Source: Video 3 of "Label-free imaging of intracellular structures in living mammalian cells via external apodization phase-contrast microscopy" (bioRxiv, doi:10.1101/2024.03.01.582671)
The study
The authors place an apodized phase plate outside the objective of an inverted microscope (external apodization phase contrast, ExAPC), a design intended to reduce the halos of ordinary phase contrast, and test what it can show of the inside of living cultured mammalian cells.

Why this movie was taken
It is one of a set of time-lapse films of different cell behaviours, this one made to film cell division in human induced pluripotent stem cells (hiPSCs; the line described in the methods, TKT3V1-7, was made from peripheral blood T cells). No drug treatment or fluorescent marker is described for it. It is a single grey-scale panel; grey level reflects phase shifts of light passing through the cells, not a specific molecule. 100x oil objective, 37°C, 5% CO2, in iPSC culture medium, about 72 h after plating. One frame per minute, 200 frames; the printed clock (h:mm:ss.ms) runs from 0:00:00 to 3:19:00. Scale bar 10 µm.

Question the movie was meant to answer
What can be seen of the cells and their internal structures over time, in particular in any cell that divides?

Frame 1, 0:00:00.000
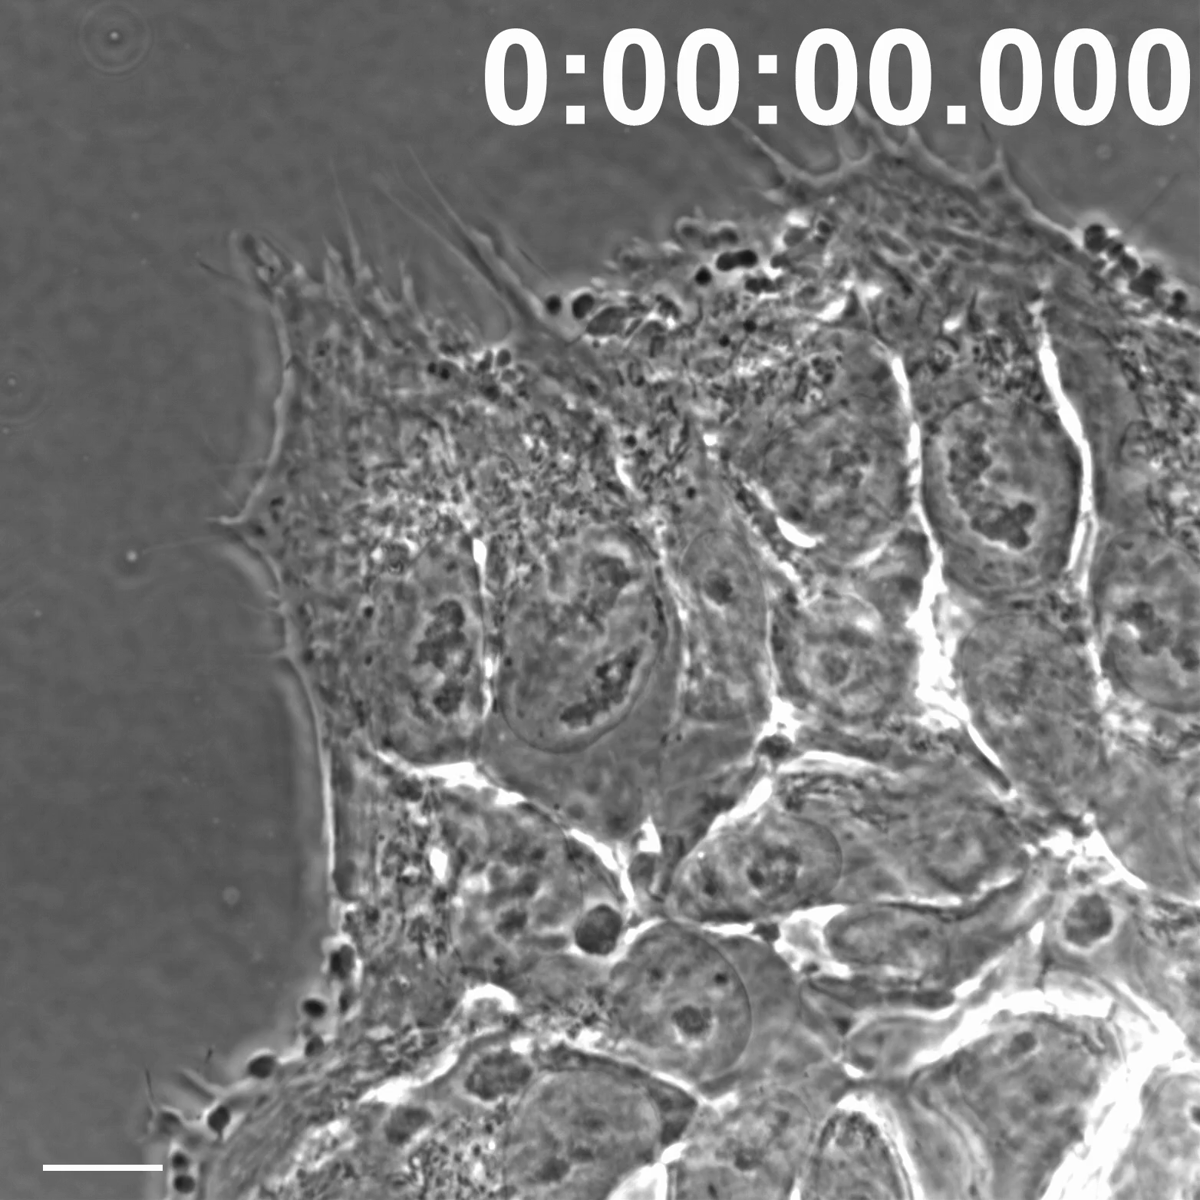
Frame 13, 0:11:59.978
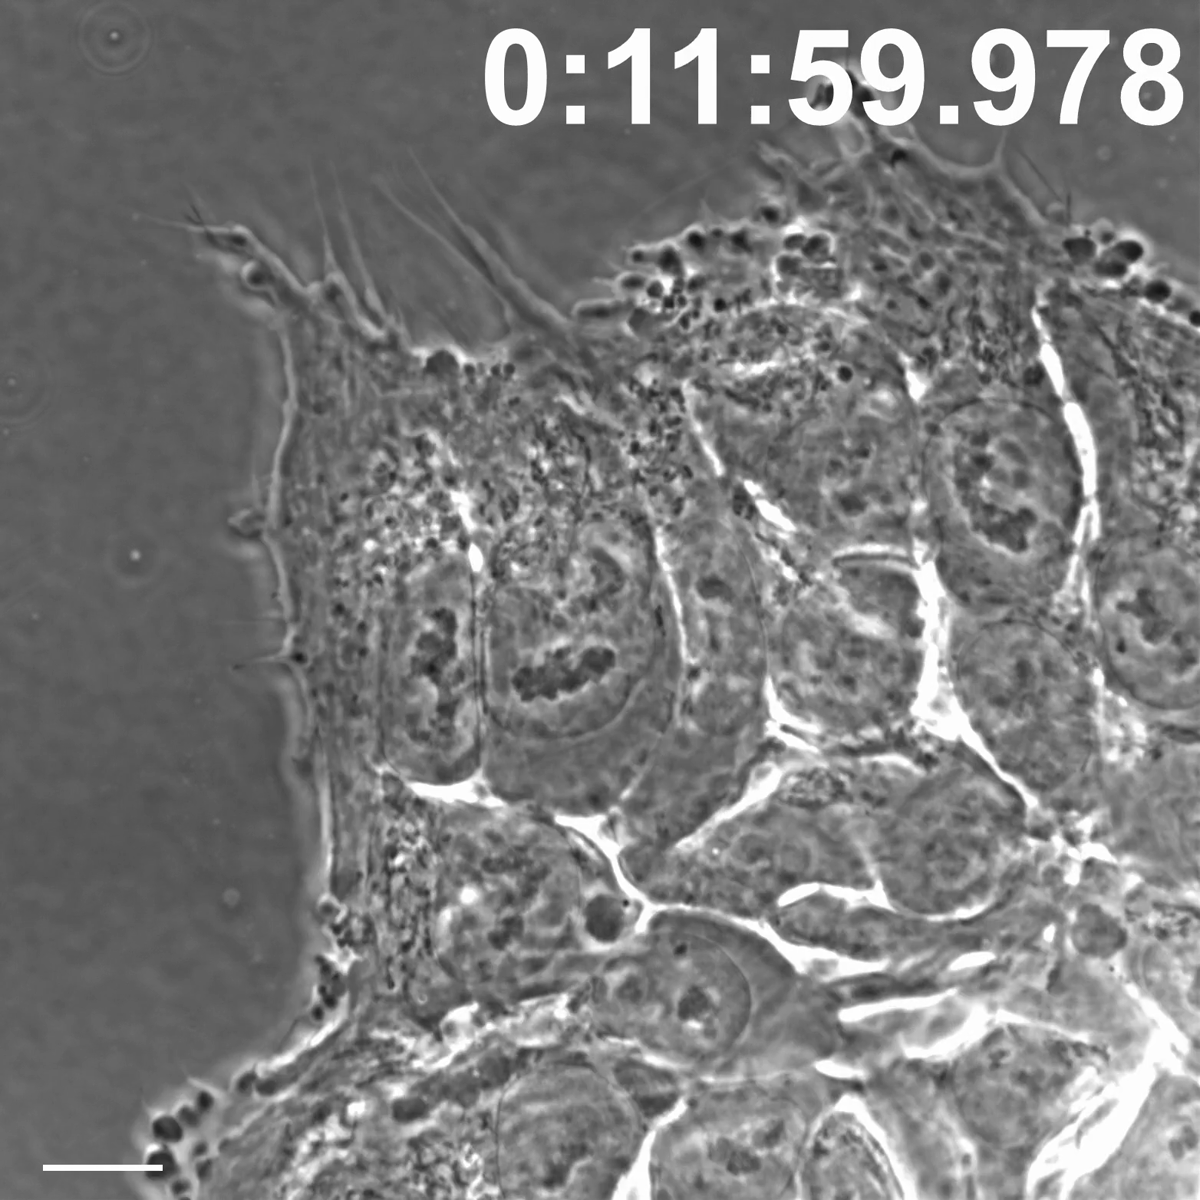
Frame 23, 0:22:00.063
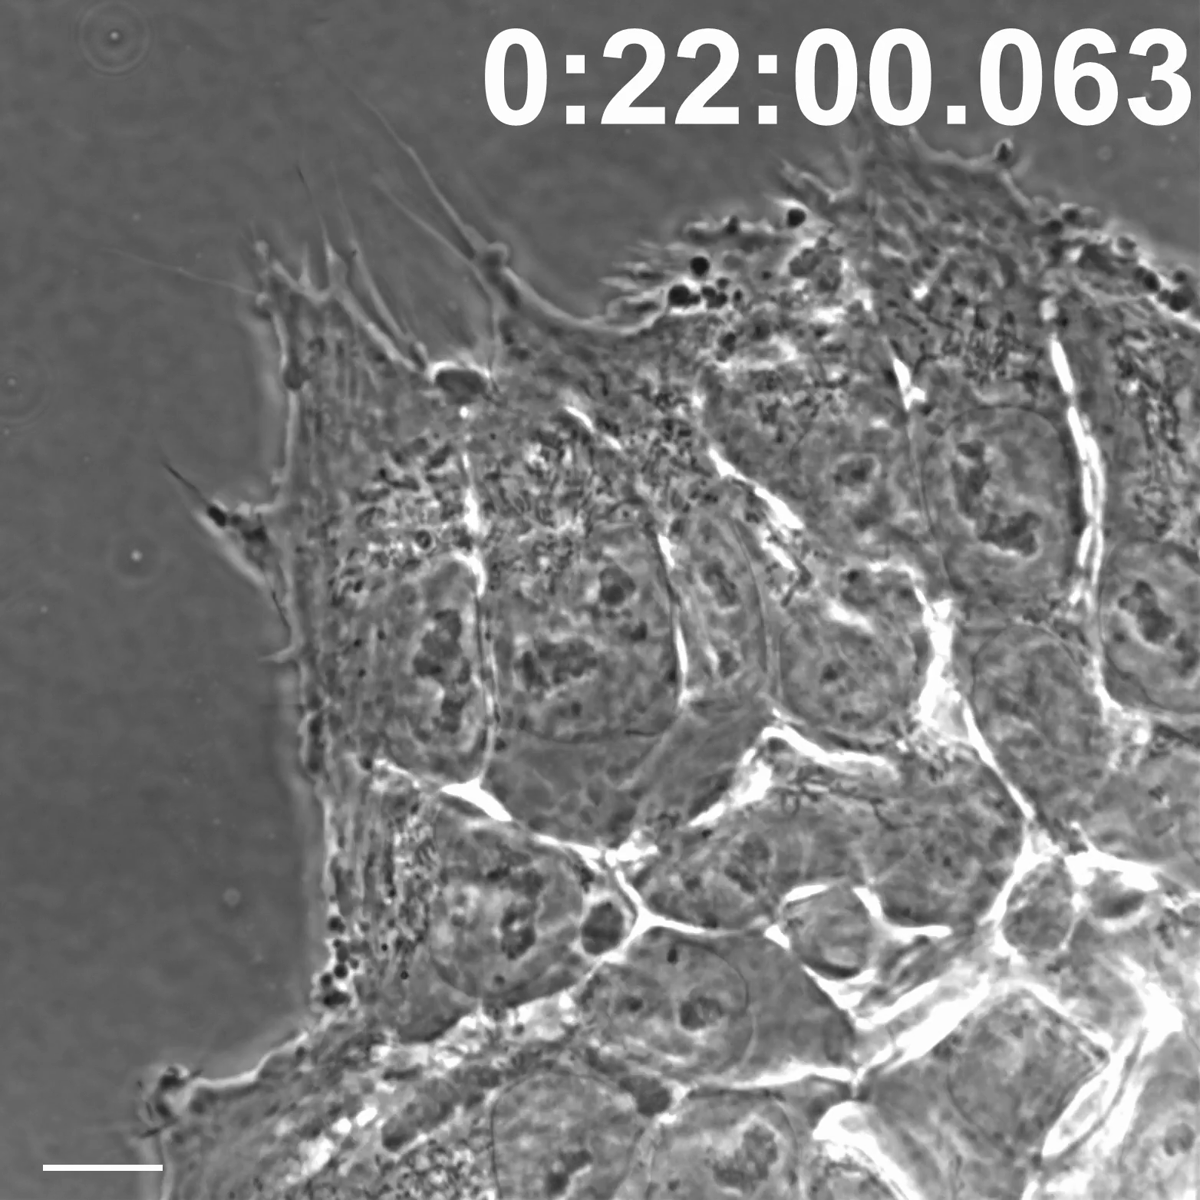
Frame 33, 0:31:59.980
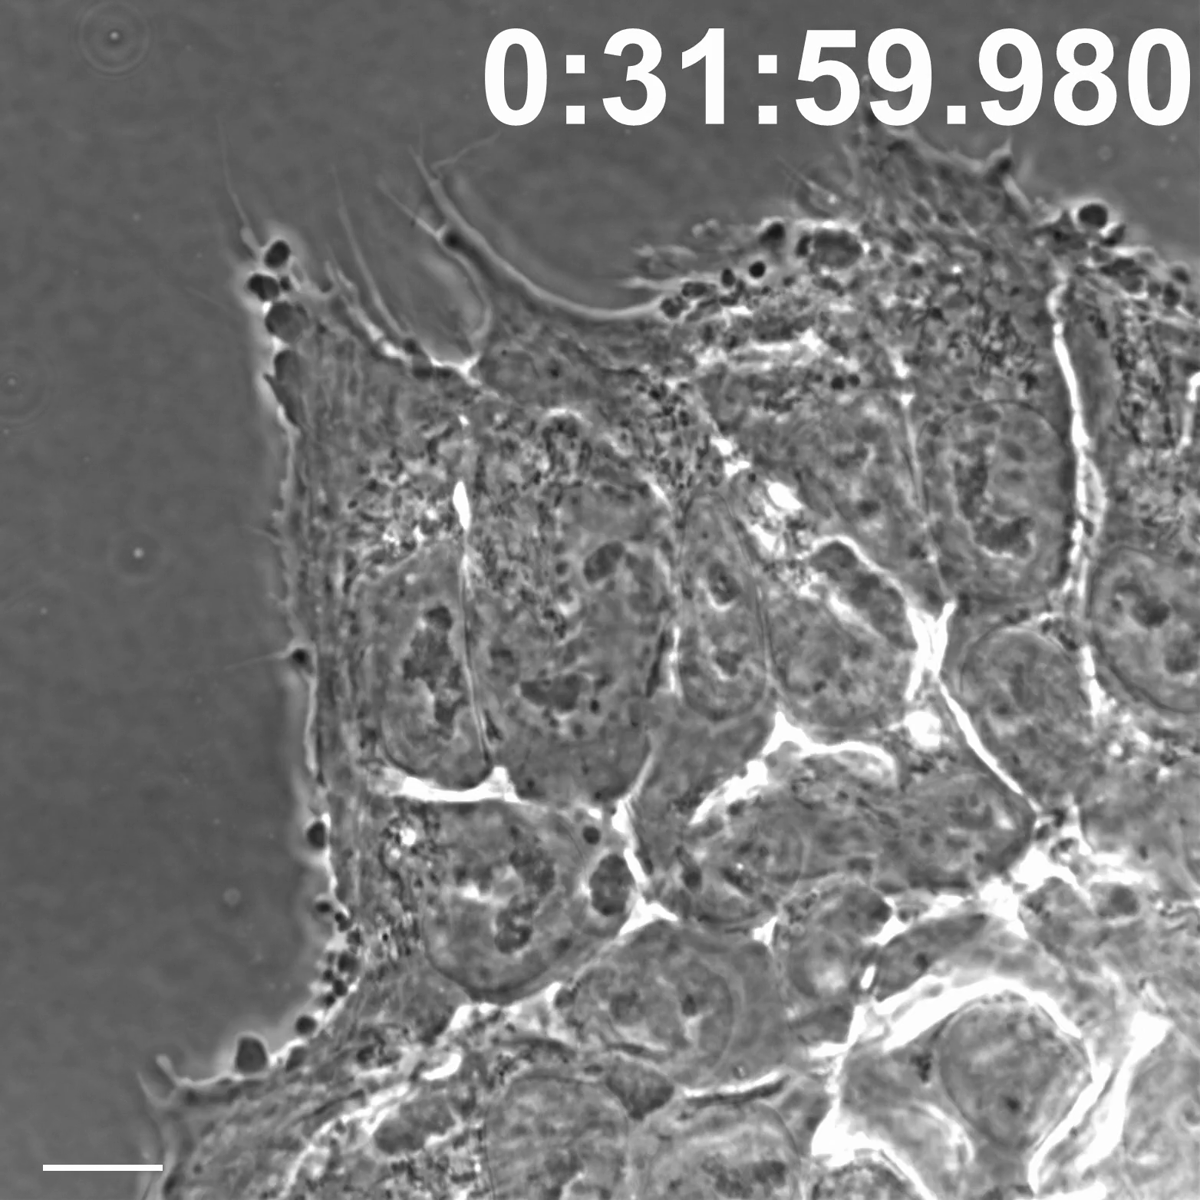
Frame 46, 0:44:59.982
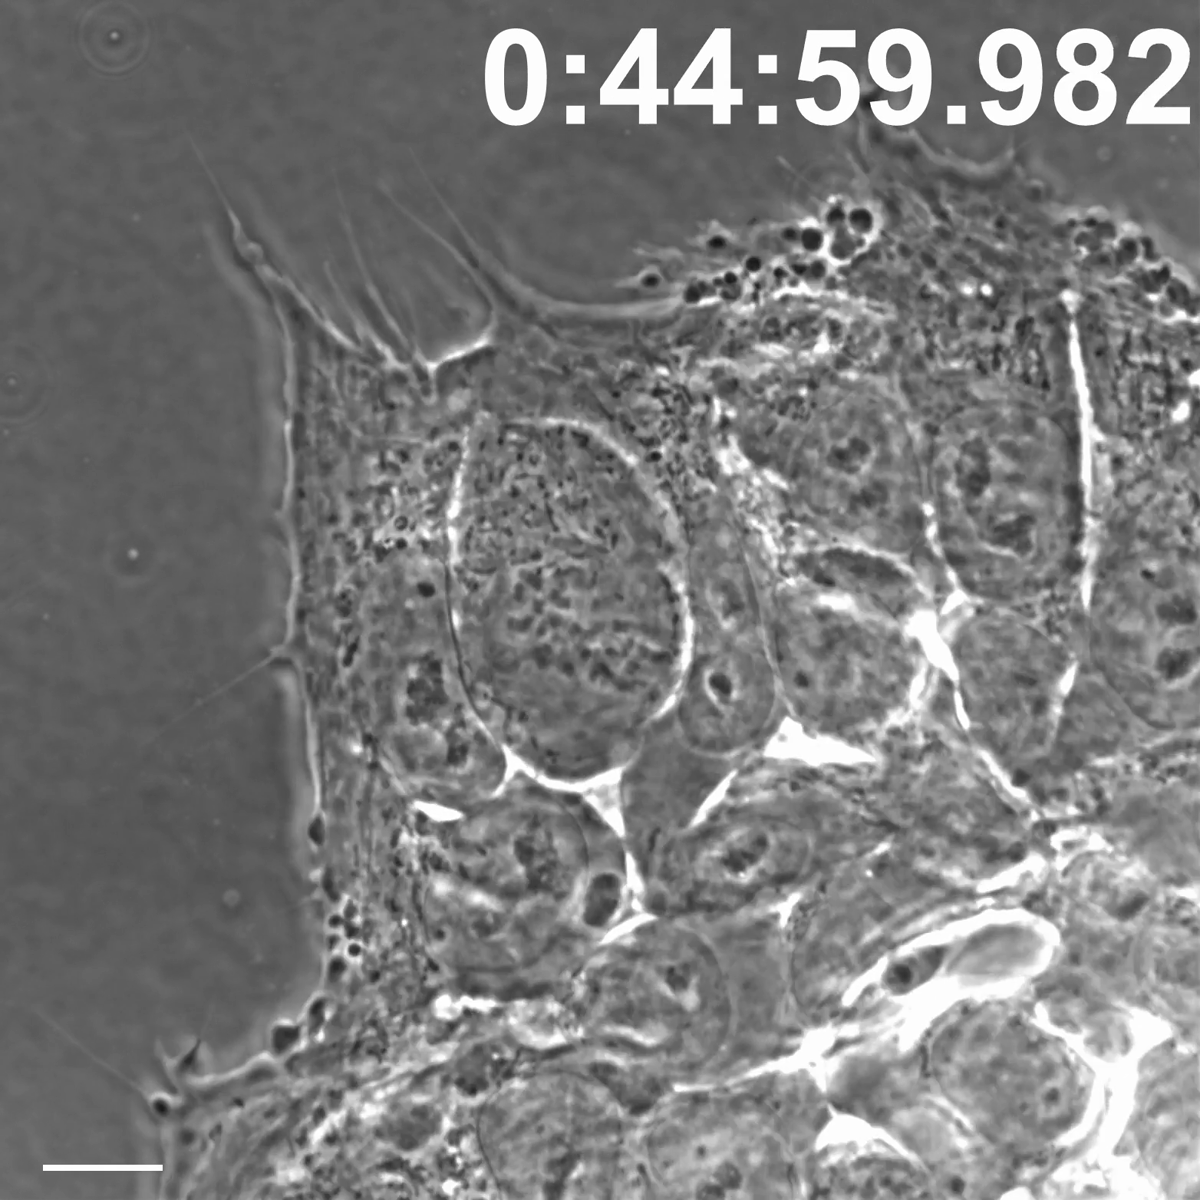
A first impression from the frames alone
A dense soft body squeezes along a cell contact, moulds into a crescent beside a nucleus, and its material seems to pass into a second body. Seen: a round or angular body sits at the junction from the first frame and is rounded and haloed during mitosis and cytokinesis. It is pinched into an hourglass at 1:48-1:50, displaced about 9 µm by 1:53, and crescent-shaped by 2:02. From 2:08 a second body swells beyond its tail, and the crescent dwindles by 2:36-2:39. Established: cells can engulf neighbour debris, and protrusions or blebs can move through gaps. Inference: engulfed fragment, bleb on a thin neck, or migrating protrusion. Reciprocal filling suggests the two parts stay connected. Its movement after the daughters re-spread hints that changing tissue pressure drives it.

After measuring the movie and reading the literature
A droplet-like body flows around a stem-cell nucleus
In one living human stem cell, a dense droplet-like body about 4 to 5 micrometres wide slides round the nucleus, flattens into a crescent in the narrow space beside it, and appears to pass piece by piece into a second body that ends up about the same size.

This is one event in one cell, and the tests that would fix what the body is (membrane labels, z-stacks, glycogen probe, hexanediol, photobleaching) could not be run.

A smooth dense body lies in the lower-left neighbour of the dividing stem cell, between that neighbour's nuclear envelope and the bright line of the cell contact. It is there from the first frame, mostly oval, sometimes two-lobed. After the daughters have re-spread it stretches into an hourglass (frames 109-112), slides about 8 µm by frame 113 and about 12.7 µm by frame 118, and then flattens into a crescent along the nucleus.

From frame 128 a second body appears beyond the crescent's tail. It grows from 3.4 µm² (frame 130) to 17.5 µm² (frame 164), while the first goes from 17.6 µm² (frame 126) to nothing by frame 163; over 17 frames the areas correlate at -0.78. Against a strict transfer, the sum ranges from 12.9 to 22.2 µm², frame-to-frame changes do not mirror each other, and total darkness falls by about 40-45% after frame 148. So net passage is supported mainly by the pictures: a nodule at the gap joins the second body at frame 152, the second body stretches to the crescent's tail at frame 157, and the last round remnant travels 7.7 µm in four minutes and vanishes beside the enlarged body. Whole-field focus was stable, though local sharpness varied by 13-14%, so out-of-plane movement is not excluded.

What is it? The authors already arrow this body in Fig. 3A as a biomolecular condensate-like structure, and for HeLa cells report that such structures fuse, change outline and disappear in 1,6-hexanediol. Their arrows stop at about movie time 1:36, before it slides. A fluid inclusion in one cell fits best: no stalk, lobing, rejoining, later rounding. The first reader's idea that the parts exchange material is supported; engulfed fragment is less likely, and a bleb or protrusion with an out-of-plane neck is the main surviving rival. Tissue pressure is untested.

Two other sites in the same field show dark, deformable bodies beside nuclei, without clear transfer. Three other movies, all HeLa, did not show the sequence.

Nearest opened paper is the published version of the source; what is left as new is the confined slide and passage in a stem cell. Human pluripotent cells make large glycogen bodies, a lead and not a test. Confined deformation and coalescence of condensates is known inside nuclei (abstract only).

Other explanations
1. Bleb or protrusion of a neighbouring cell pushed into or under this cell, filling and emptying through a thin neck (about 27%). For: blebs at the free colony edge have the same dark look; hESC bleb (abstract); non-constant visible total would fit material moving out of plane. Against: halo all round, no persistent stalk; the last remnant travels as an isolated drop. A neck at another height is not excluded.
2. Engulfed apoptotic fragment or phagosome (about 9%). For: round, dense, inside a cell outline. Against: repeated lobing, flattening and rejoining are unusual for a single phagosome. Dying cells nearby were not searched for systematically.
3. Two unrelated bodies with focus changes (about 6%). For: local sharpness varied 13-14% (CV), and totals are not conserved. Against: stable whole-field sharpness, intermediate nodules, final arrival of the remnant, opposite trends. Not excluded without z.
4. Macropinosome or water-filled vacuole (about 3%). Against: dark like nucleoli, whereas gaps between cells are bright; inference from contrast only.

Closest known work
Nearest opened: PMC12914761 (published version of the source; passages opened): same body named BCL; HeLa BCL fusion, perimeter change, hexanediol loss. What is left as new: in hiPSCs, the slide round the nucleus, the hourglass and crescent shapes, and the passage into a second body.
PMC4643957 (passages opened): hPSCs contain large cytoplasmic glycogen bodies by EM, massive with GSK3 inhibition. Same cell class and possible identity; fixed cells, no dynamics.
Not opened, abstracts from search only: PMC11574006, confined migration deforms and coalesces nuclear condensates - same physical idea, different compartment. PMC9424315, cytoplasmic forces reorganise nuclear condensates in oocytes. PMC10191439, stress granules have non-spherical base shapes. PMC12706056, glycogen phase separation in E. coli. PMC6414319, dynamic blebbing in hESC, which supports the bleb rival.

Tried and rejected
Fixed grey-level thresholds fragmented the body because phase halo lightens the middle of large bodies. Seed-relative thresholding gave partial outlines. A first watershed returned no output and was rerun on a crop, still failing in a few frames. Minute-by-minute exchange between A and B was tested and not found (difference correlation +0.12). Conservation of total area or darkness was tested and not found (area sum 12.9-22.2 µm²; darkness falls about 40-45% after f148). Focus as cause: whole-field CV 2.7%, local nuclear regions CV 13-14%, so local focus shifts remain possible. Video 2 was searched by eye in selected frames and nothing matched the full behaviour. Tissue pressure as driver was not testable with one event.

